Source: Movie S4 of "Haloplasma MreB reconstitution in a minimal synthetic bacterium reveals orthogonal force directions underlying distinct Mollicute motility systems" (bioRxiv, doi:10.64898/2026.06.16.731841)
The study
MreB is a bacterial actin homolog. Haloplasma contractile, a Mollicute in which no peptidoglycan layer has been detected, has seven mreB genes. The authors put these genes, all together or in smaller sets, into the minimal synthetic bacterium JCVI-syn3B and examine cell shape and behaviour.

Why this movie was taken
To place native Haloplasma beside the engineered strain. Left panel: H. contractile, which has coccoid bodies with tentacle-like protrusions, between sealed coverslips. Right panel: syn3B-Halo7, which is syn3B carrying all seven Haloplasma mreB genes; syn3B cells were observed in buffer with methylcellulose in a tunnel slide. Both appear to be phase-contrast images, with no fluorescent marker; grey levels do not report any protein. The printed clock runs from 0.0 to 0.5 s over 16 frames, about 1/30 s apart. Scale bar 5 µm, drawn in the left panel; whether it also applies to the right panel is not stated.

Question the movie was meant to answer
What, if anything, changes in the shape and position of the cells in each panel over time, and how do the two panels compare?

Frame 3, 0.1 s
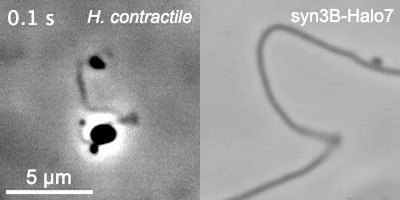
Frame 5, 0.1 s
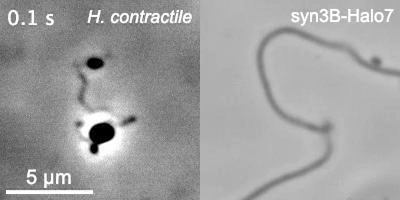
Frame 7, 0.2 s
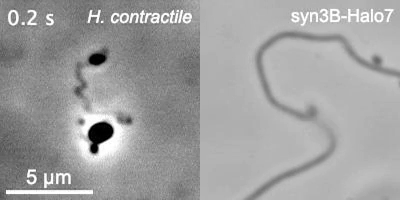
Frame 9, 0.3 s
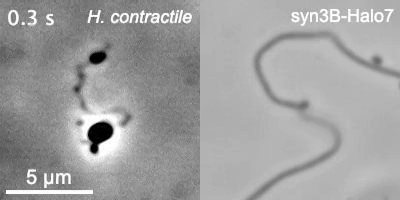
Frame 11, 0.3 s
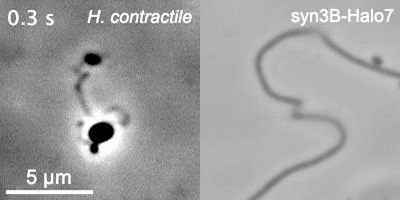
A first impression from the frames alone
The first kink splits: a rounded bend stays behind with its turn, while the travelling fold ends with a net turn of the opposite sense. Seen: at the start one acute kink reverses the filament's heading. From frames 4-5 a rounded bend separates from it. By frame 16 that bend turns the filament by about as much, and in the same sense, as the first kink did (roughly 130 degrees by eye), whereas the travelling Z-shaped fold has a smaller net turn in the opposite sense. The loop arm ahead of the fold has meanwhile lost its bow. Inference: one kink became a parked bend plus a moving front that gathers the loop's curvature as it goes. This bookkeeping distinguishes a travelling front from a kink that merely swings, and the notes do not describe the change of sign.

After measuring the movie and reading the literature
Loop leaves a standing bend; turn changes sign
In one filament of a minimal bacterium carrying seven Haloplasma actin genes, a small travelling loop left a strong bend behind while its own net turn went from leftward through zero to rightward, and a longer recording of the same filament shows that a similar bend was already there before the loop left.

Three tests are missing: the loop's shape in three dimensions, a mark fixed to the filament, and other cells. What follows describes one filament.

The engineered filament begins with one sharp kink and ends with a rounded bend plus a small Z-shaped fold some distance away. I traced it in all 16 frames and compared headings on either side of each feature. The reader's description holds, except that the bow ahead of the fold first grew and was only partly lost. The turn in the bend left behind rises from about 10 to 134-149 degrees. Net turn across the fold falls from 122 degrees to zero at frames 10-11 and to about -66 at frame 16 (range -55 to -78). Filament lost ahead (79 px) equals that gained behind (77 px), so a front really travels, at about 12.5 um/s, close to the paper's speeds for this strain.

The explanation needs correcting. The right panel is a crop of the Halo7 cell in Movie S5, about 4.3 s in, which also shows that the scale bar applies to it. In S5 a rounded bend of the same sense, turning 86-151 degrees, sits near this place for about 1.3 s before the movie starts, and a bend of 123-147 degrees remains after the fold has left. The likely order is that an existing bend sharpened, a loop started there, and the loop left. The bend was weaker (86-108 degrees) shortly before, so the event may have strengthened it.

The sign change has a simple geometric reading. At 140 px from the attached dot, heading stays at 88-92 degrees for frames 1-13, while behind the loop it settles at 165-180. The loop therefore moves into filament already curving the other way, and heading ahead drops below heading behind. Against a purely passive path, filament at 180-200 px turned by about 50 degrees before the loop arrived.

A second event agrees in part. In Movie S3 a 99-degree kink becomes a 55-degree bend plus a 27-degree loop, then a 105-degree bend with a loop of zero net turn; the values are not monotonic and never reverse. It is the same cell. So the hand-over is seen in 2 of 2 events, and the reversal in 1 of 2, all in 1 cell.

The paper names these movements, prints this sequence in Fig. 2E and draws the loop edge-on as a Z in Fig. 6A. In what I could read it measures no turn and mentions no standing bend; its Supplementary Text was not available. Spiroplasma kinks also change heading as they pass, by helicity switching. What remains is modest: loops may start at persistent bends. Cause and mechanism are untested.

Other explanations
1. One kink truly splits into a NEW bend plus a front (first reader). For: S4 alone looks so; the bend gained about 130 deg from frame 1 and is stronger after than at indices 55-61. Against: S5 shows a bend before the kink. 0.15.
2. The front gathers and carries the loop's curvature. For: frames 9-16, arm turn falls by about 82 deg while the fold changes by about 74. Against: with end headings nearly fixed this is close to an identity; heading at 140 px barely moves; what is lost is mostly the bow that grew in frames 3-12. 0.15 as an active process.
3. Projection of a rotating helical turn. For: the fold goes dot, hook, Z, with blur. Against: headings were measured on the arms outside the fold. Hidden 360-deg turns remain possible. 0.1 for the sign change.
4. The kink merely swings. Contradicted by 79 px lost ahead and 77 px gained behind. Below 0.03.

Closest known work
Nearest: the source preprint 10.64898/2026.06.16.731841 (opened): same event, named loop formation and displacement. Left as new: the angles, the sign change, the standing bend, and that the bend predates the kink (1 cell).
PMC9663586 (opened, passages): Spiroplasma proteins in Mycoplasma capricolum; kinks travel at 10.8 um/s (12.0 in S. citri), a similar speed. Differs: kinks separate opposite helicities on helical cells; no standing bend in the passages read.
PMC6244147 (opened, passages): paired Spiroplasma kinks, the first changing helicity and orientation, the second restoring them. Similar: a travelling defect resets heading behind it. Differs: helical body, paired kinks.
PMC9710875 (opened; only its reference list matched). PMC8432965 and PMC13310574 (search openings only): helicity-switching swimming. Searches in checks found no closer result.

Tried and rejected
Independent repeats in S3: rejected, as panels II-IV are the same S5 recording. 'Loop arm loses its bow': only partly true. Tangent kymograph inside the fold: not used for turn because crossings and blur make it unreliable; its dip near 60 px lies at a tracing waypoint and was ignored. Automatic S5 turns after index 79 mix in other bends and shortcut loops (133-207 deg), so only indices 44-79 were used. Crude width comparison for scale failed (4-12 px); the template scale replaced it. First 'loop' averages in a check are wrong at frame 3 because of the 180-deg wrap; the values quoted come from a check.

